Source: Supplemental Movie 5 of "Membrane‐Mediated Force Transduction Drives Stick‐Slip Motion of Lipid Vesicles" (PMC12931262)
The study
No cells are filmed. The authors enclose one ferromagnetic particle (nominal radius 4 µm) in a giant lipid vesicle, turn it with a rotating magnetic field (10 mT, 1 to 10 Hz), and test how the fluid membrane and the particle affect each other. The vesicle lies on a BSA-coated glass surface.

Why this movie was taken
It belongs to the experiments on membranes with two coexisting fluid phases (DOPC/DPPC/cholesterol), which start with two domains (Janus). Epifluorescence, shown in grey: rhodamine-lipid labels the liquid disordered (Ld) phase, so Ld is bright and liquid ordered (Lo) is dark. The particle is unlabelled; the paper describes it as a faint dark spot in such images. The field axis is parallel to the substrate; the text cites this movie for driving above 2 Hz, but the exact frequency is not given. Single panel, 70 frames, printed clock 0 to 69 s, scale bar 30 µm.

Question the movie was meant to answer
Does the rotating particle affect the arrangement of the membrane domains, and if so how?

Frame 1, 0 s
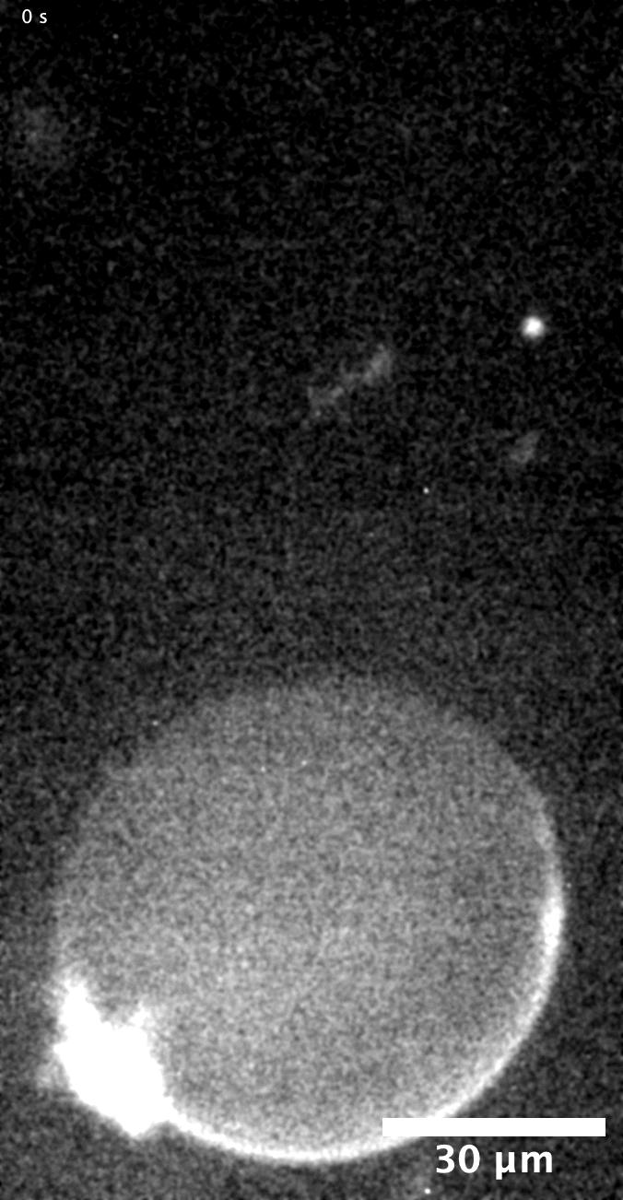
This is a synthetic membrane, not a cell: a giant vesicle about 70 µm across, whose DOPC, DPPC and cholesterol separate into two coexisting fluid phases. Saturated DPPC and cholesterol pack into the liquid ordered (Lo) phase, while unsaturated DOPC dominates the liquid disordered (Ld) phase, which takes up the rhodamine-lipid. Each phase boundary costs line tension, so in other vesicles of this kind small domains merge until one of each remains, the Janus state. Both phases are fluid, so lipids and whole domains can be carried by flow within the membrane. The enclosed magnetic particle, turned by the field, should shear the lumen and nearby membrane; the experiment asks whether that stirring can move or break up domains against line tension.

The vesicle now looks two-domain: Ld forms one continuous bright arc along the lower and right rim, while the upper and left rim is dim, consistent with a single Lo domain. The hazy interior is probably out-of-focus membrane above and below, so domains there could be missed. A saturated mass at the lower left edge is probably a lipid aggregate attached to the membrane, and its glare hides the local phase pattern. I cannot identify the particle, nor tell from one frame whether it is already turning.

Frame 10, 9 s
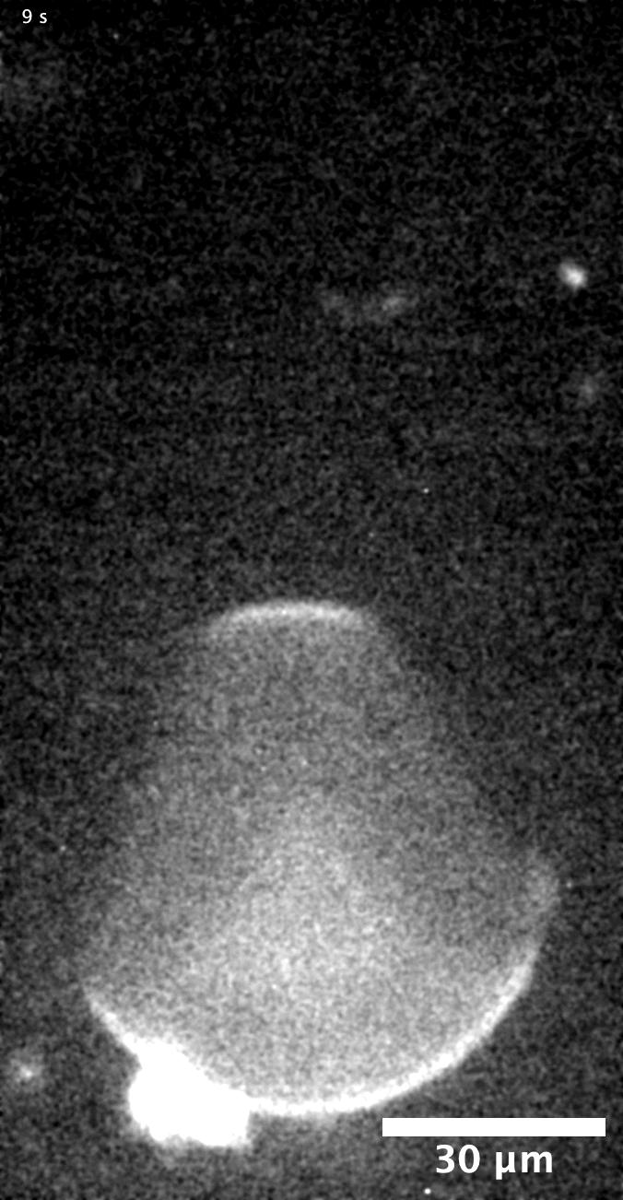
From about 3 s the vesicle begins to move, and its Ld phase sends a thin tongue across the Lo side. The tongue meets the upper rim by 6 s as a strip only a few µm wide. By 9 s it forms an Ld arc roughly 20 µm wide, with dim, presumably Lo, flanks separating it from the main Ld arc below. The upper rim, one continuous Lo stretch at the start, is now interrupted. The tip and the new arc stay on the same circle, about 68 µm across, so the cone is the shape of the Ld domain; the vesicle itself stays round.

The sudden onset suggests that the particle began turning and stirred the lumen, which dragged the membrane, but I still cannot see it. The arc's widening within about a second fits flow carrying Ld over the rim; an Ld strip already hidden on one face could instead have rotated into focus. A hazy wedge below the arc suggests that it is joined to the main Ld domain through out-of-focus membrane.

The attached aggregate slides about 12 µm along the lower rim, so the membrane or the whole vesicle is turning. Debris ahead of the vesicle speeds up at the same moment, some of it sideways, which fits flow set up by the vesicle rather than an independent drift.

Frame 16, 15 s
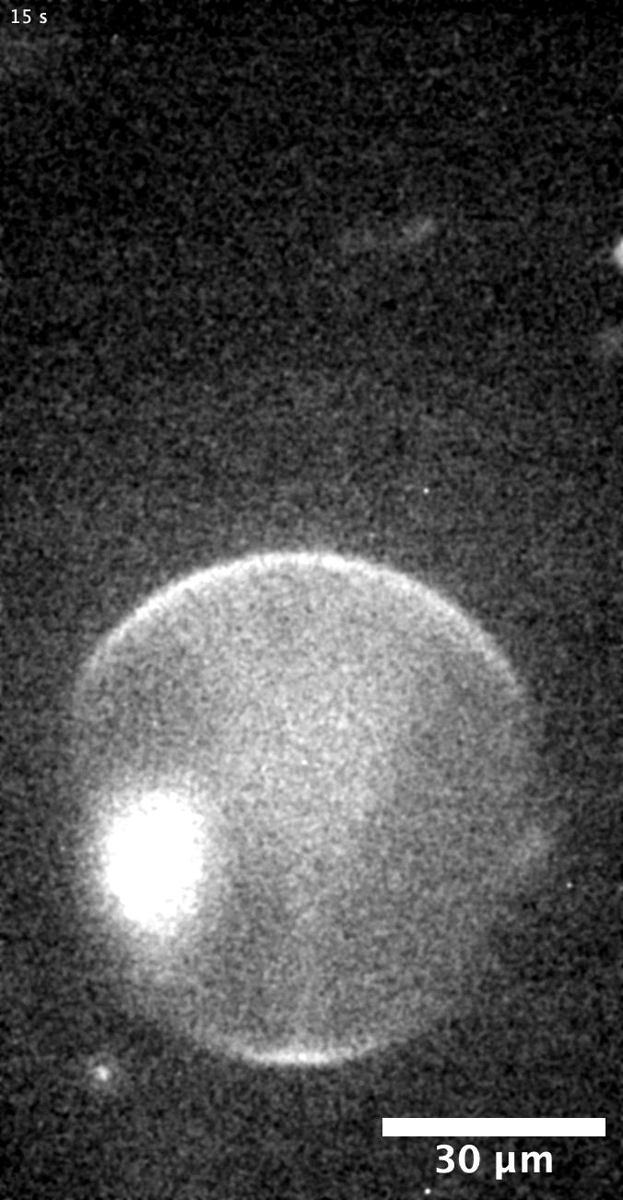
The Ld domain is now a band with a narrow waist, and the waist is carried across one face of the vesicle from the upper pole to the lower one. At 10 to 11 s the thin part lies near the upper pole, at 12 s a narrow strip crosses mid-face, and by 14 to 15 s the band is wide above and tapers to the lower rim. The rim arcs follow: the upper one widens from roughly 20 to 70 µm as the lower one shrinks from about 60 to 25 µm. The arcs are therefore cuts through one stretched domain, and their exchange shows the pattern circulating rather than lipid emptying from one pole into the other.

The attached aggregate leaves the lower rim, blurs as it goes out of focus and travels about 30 µm toward the opposite pole. It rises while the waist descends, as expected if they lie on opposite faces of a membrane turning about a side-to-side axis. A faint blurred spot on the right flank barely moves. Such turning is probably driven by lumen flow from the unseen particle, with rolling of the whole vesicle possible. The thin waist itself must have been drawn out by stretching, or been present beforehand, because rigid turning cannot make one. The outline remains round throughout.

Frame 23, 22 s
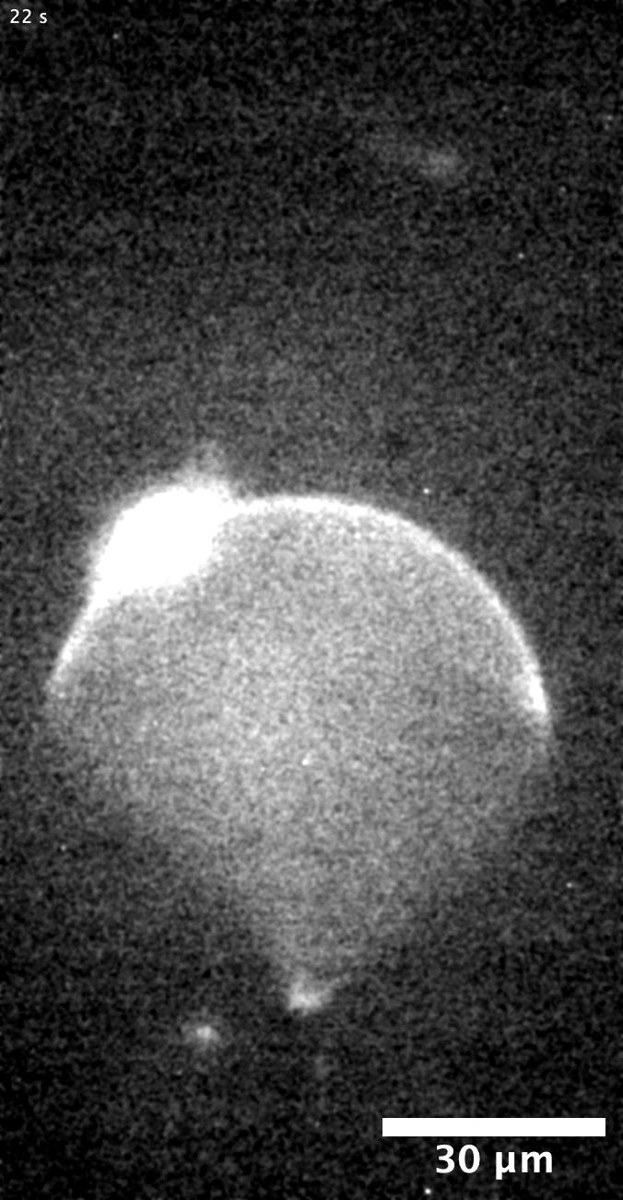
The wide part of the Ld band comes round over the upper pole while its waist passes under the lower one. The upper cap extends down both flanks until it lines most of the upper half by 22 s, ending abruptly at its presumed boundaries with dim Lo. The attached aggregate climbs about 40 µm and comes into sharper view at the upper rim. The vesicle itself shifts only about 8 µm, so translation cannot explain that transport; membrane circulation or whole-vesicle rolling must contribute.

At the opposite pole the Ld arc narrows from about 25 µm at 15 s to a strip a few µm wide at 18 to 20 s. It flares briefly at 21 s and is narrow again at 22 s. Haze tapering into that tip shows a stretched Ld tongue still joined to the cap, held out against line tension, which would shorten its long boundary. The tongue thins but never visibly disappears from the rim, so no lasting fragmentation is evident. One image per second cannot resolve a particle turning above 2 Hz, but the membrane pattern shifts only modestly between images, so this slower circulation is followed well enough. The particle remains unidentified.

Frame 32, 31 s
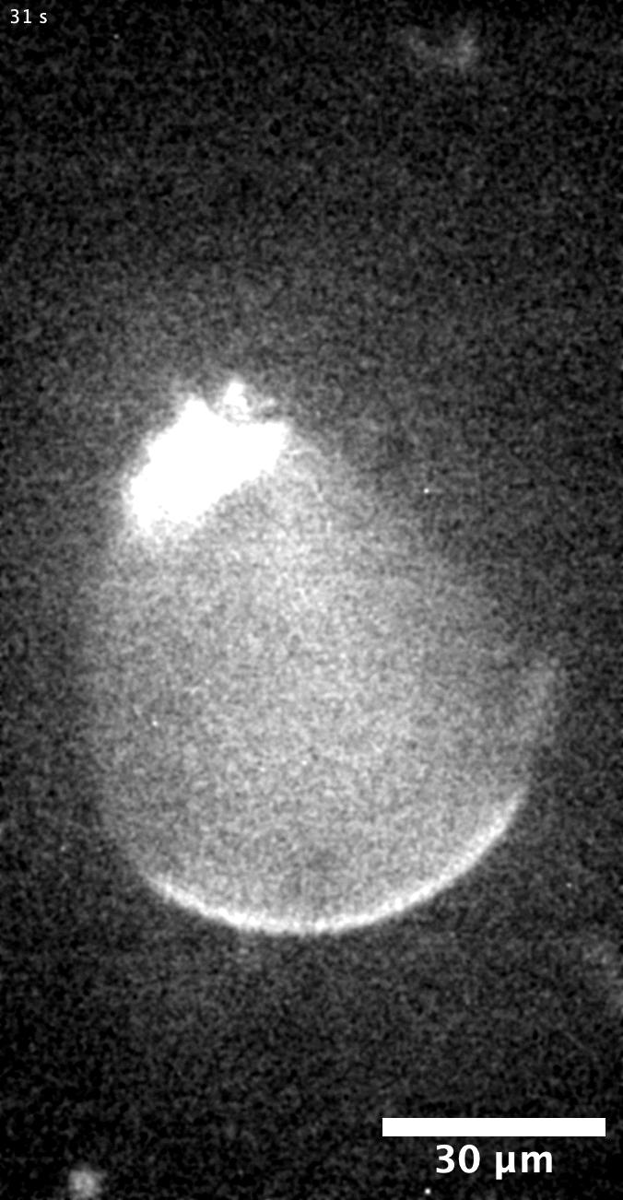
The Ld band keeps circulating, and its waist now travels back up to the upper pole, so the wide part lies at the lower one. From 24 s the upper cap dims and retreats, with a strip of nearly even width across the face at 26 to 27 s. By 30 s only a short arc remains beside the attached aggregate. Meanwhile the lower Ld arc grows from roughly 20 to 60 µm. The waist passed down one face earlier and now passes up, as expected for one continuing turn of the membrane about a side-to-side axis; the flow need not have reversed.

The two flanks do not turn together. On the left side the aggregate lingers at the upper rim, moving about as far as the whole vesicle, while on the right flank a small spot of attached lipid descends along the rim from 26 to 30 s and the Ld edge sweeps round faster. Rigid rolling would carry both sides at one rate, so the fluid membrane is probably sheared between them, which would stretch the domain. The Lo rim outside the haze remains round. A faint dark patch inside the lower rim, clear only at 31 s, could be the particle, but I cannot confirm it.

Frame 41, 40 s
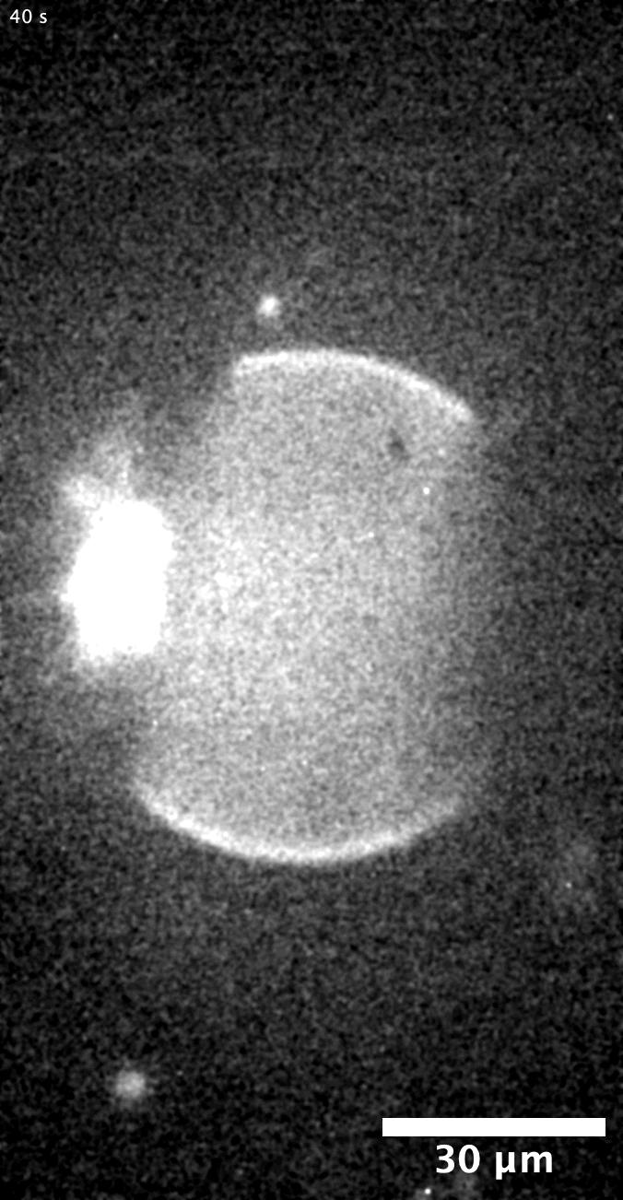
The wide part of the Ld band leaves the lower pole and spreads onto the upper one, so for a time the domain is stretched fairly evenly across the vesicle. Its upper rim arc is only about 10 µm long at 34 s, partly hidden by the aggregate, then widens to roughly 35 µm by 40 s, while the lower arc shortens from about 65 to 45 µm. The hazy wedge broadens into a band joining both caps, with dim, presumably Lo, flanks. The waist has passed the upper pole without breaking, and it is wider than when it passed the lower pole at 18 to 22 s, so the Ld is becoming more evenly spread around the vesicle.

The attached aggregate now descends the left flank, moving about 20 µm while the vesicle and debris drift upward; its earlier quiet position was the top of its path. The small attached lipid spot descends the opposite flank as well. Both sides sinking together rules out simple rotation within the image plane and fits circulation about a side-to-side axis. From 33 to 38 s the spot rides at the lower arc's right end, so the apparent outward flare there is mainly attached lipid carried by the membrane.

A dark spot beneath the upper cap stays fixed as the vesicle moves, so it is probably an optical blemish rather than the particle.

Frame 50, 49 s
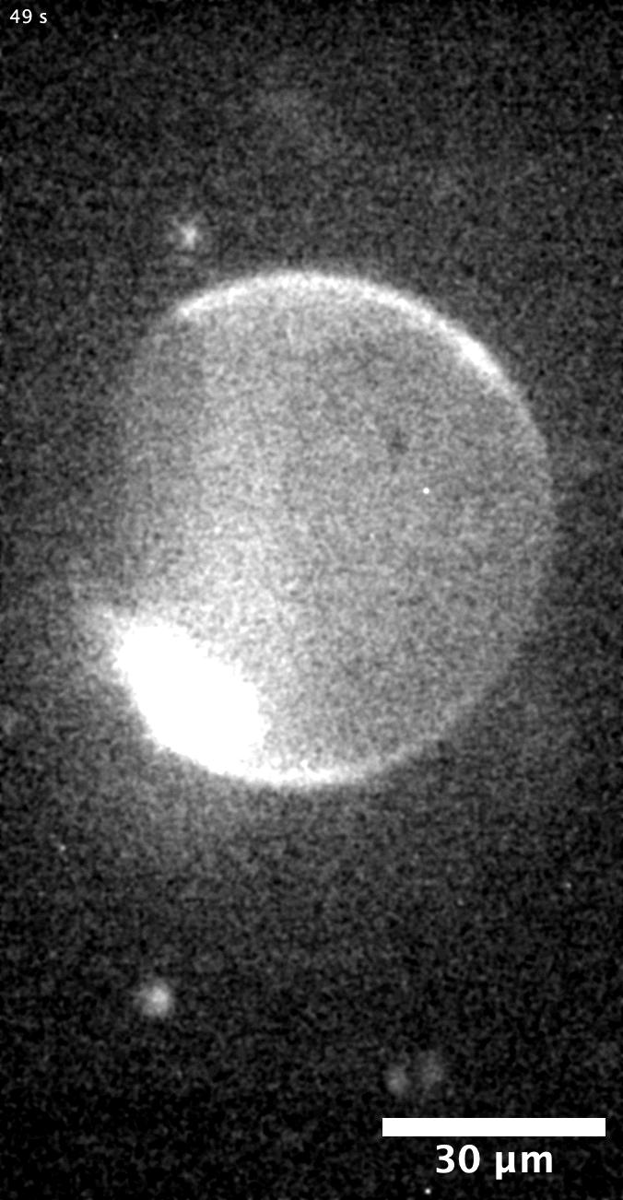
The wide part of the Ld band again comes over the upper pole and right flank, much as it did at 22 to 23 s. The right-hand edge of the domain has therefore made about one turn in roughly 25 s. By 42 s the upper cap has extended toward that flank while the lower arc has halved to about 20 µm, leaving an oblique band between them. The waist at the lower pole is far broader than the strip of a few µm seen there at 18 to 20 s. From 46 s a fainter rim joins the two along the right side, and by 49 s it is almost continuous. Its intermediate brightness may mean that the domain edge lies just out of focus, or that fast motion blurs Ld with Lo.

The attached aggregate slides almost 20 µm down the left flank while the vesicle and debris drift about 10 µm upward. The cap extends the opposite way round the rim, so rigid in-plane rotation cannot explain both; membrane circulation about a side-to-side axis, probably driven by the particle, fits better.

The nearly round outline, including a dim Lo-side edge, agrees with the earlier cones being domain shapes. The dark spot stays fixed throughout, so it is very likely a blemish; the particle remains unidentified.

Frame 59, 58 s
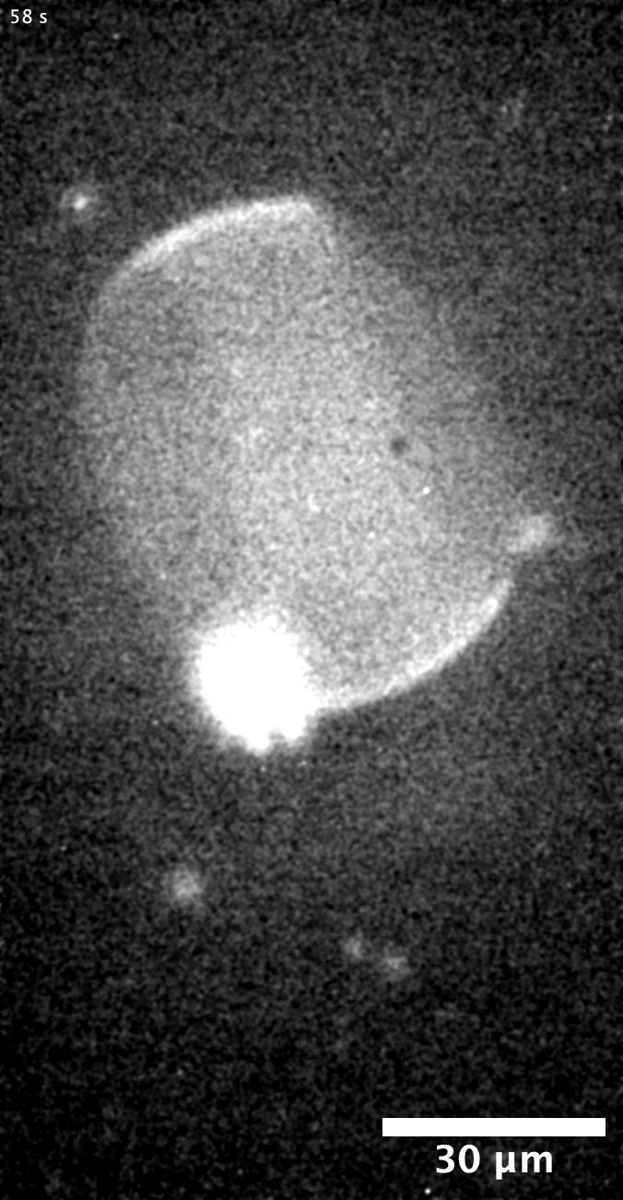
The right-hand edge of the Ld band completes another half turn: Ld leaves the upper right flank and its wide part reappears at the lower pole. The upper cap shrinks first, from almost 60 µm to about 25 µm by 52 s, as the lower arc extends up the right side. By 58 s, Ld caps of roughly 30 and 40 µm sit at the two poles, linked by an oblique hazy band. The caps now differ much less than in earlier turns, so continued flow is leaving a more even Ld belt between dim, presumably Lo, flanks. The straight right edge is probably a domain boundary rather than a flattened vesicle.

A small spot of attached lipid travels about 25 µm down the right flank, repeating the descent seen at 26 to 34 s. That gives about 26 s per turn on this side. On the left, the large aggregate reaches the lower rim and slides roughly 10 µm along it, having taken about 30 s to descend from the upper rim, so that side turns more slowly. Both flanks carry lipid downward in focus, which argues against in-plane rotation and favours a sheared circulation about a side-to-side axis, probably driven by the unseen particle.

Debris ahead is pushed aside while debris behind is drawn in faster than the vesicle advances, so much of the outside flow is probably made by the vesicle itself.

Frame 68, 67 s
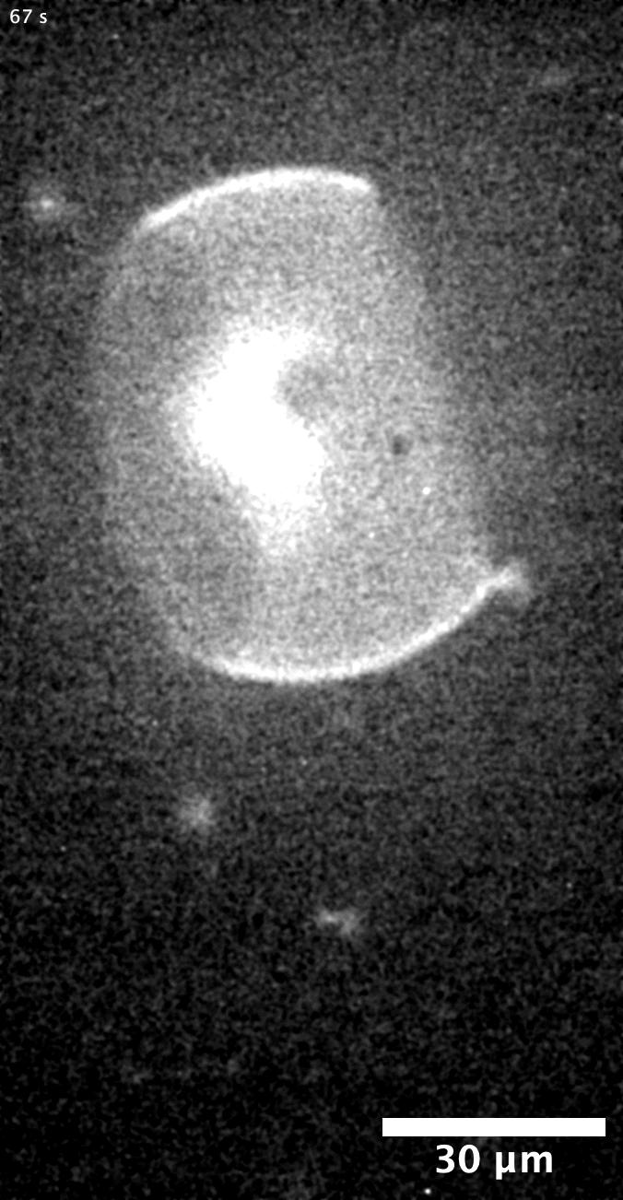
The Ld belt makes its last move and then halts within about a second, with its stretched layout intact. The attached aggregate leaves the lower rim by 60 s and crosses one face about 30 µm to the vesicle's centre at roughly 15 µm/s. It passes mid-height about 45 s after doing so at 16 s, one full loop, against about 26 s for the lipid spot on the other flank. By 62 s the aggregate, the domain edges and the vesicle have all stopped together. At this scale flow has no inertia, so such a stop points to the drive being cut or the particle stalling, though I cannot see which. Slow debris drift remains, similar to that before the motion began.

Ld arcs of roughly 35 and 45 to 50 µm persist at the two poles. Line tension of about 2 pN was measured in another DOPC/DPPC/cholesterol mixture (PMC9415386), enough by my estimate to reshape a free domain of this size within seconds. The belt nevertheless persists, with a smooth right edge, as expected if separate Lo domains cap its two sides. Since 9 s some Ld has met the rim at both poles through about two turns, which fits a belt that runs all the way round.

A round dark notch about 6 µm wide, beside the aggregate from 62 s, is the best candidate yet for the particle, though it could be a gap in the aggregate. The lower arc's end is flared where the small attached lipid spot meets it.

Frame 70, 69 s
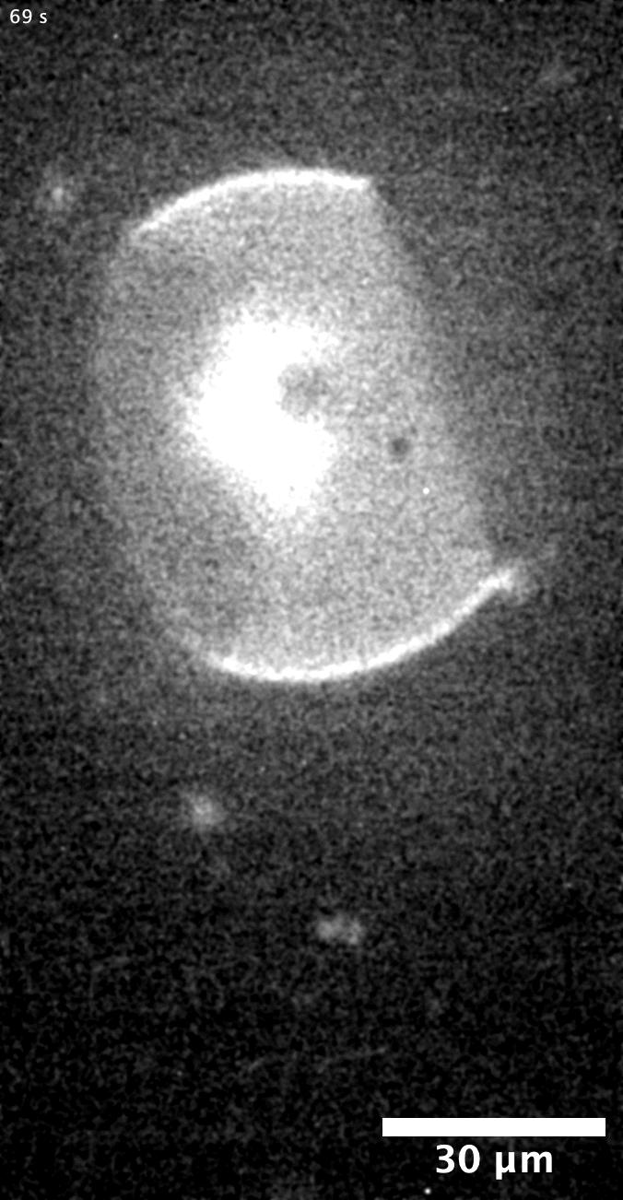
The Ld belt does not visibly change to the end of the movie: its rim arcs stay at roughly 35 and 50 µm, joined by the hazy band, and the vesicle does not move. The band's right edge is nearly straight. That fits an Ld/Lo boundary already close to the short, round line that line tension favours, seen edge-on, so little further relaxation is expected if an Lo domain caps each side. Debris still wanders slowly, but about as much as it did before the membrane started to move, so it is not evidence of residual stirring.

The glare of the aggregate reaches slightly further around the round notch, which stays in place. That weakens the suggestion that the notch is a gap in the aggregate. No dark spot lay at this site while Ld haze crossed it earlier, so a fixed optical blemish is unlikely. The notch could be the particle, at rest beside the aggregate.

Overall, after a quiet start the Ld domain was stretched and carried round the vesicle for about two turns of its faster side, and its thin waist broadened until it ended as a probable belt rather than the initial layout. Particle-driven flow is the likely cause, but this view shows neither the rotation nor whether Lo was truly split.

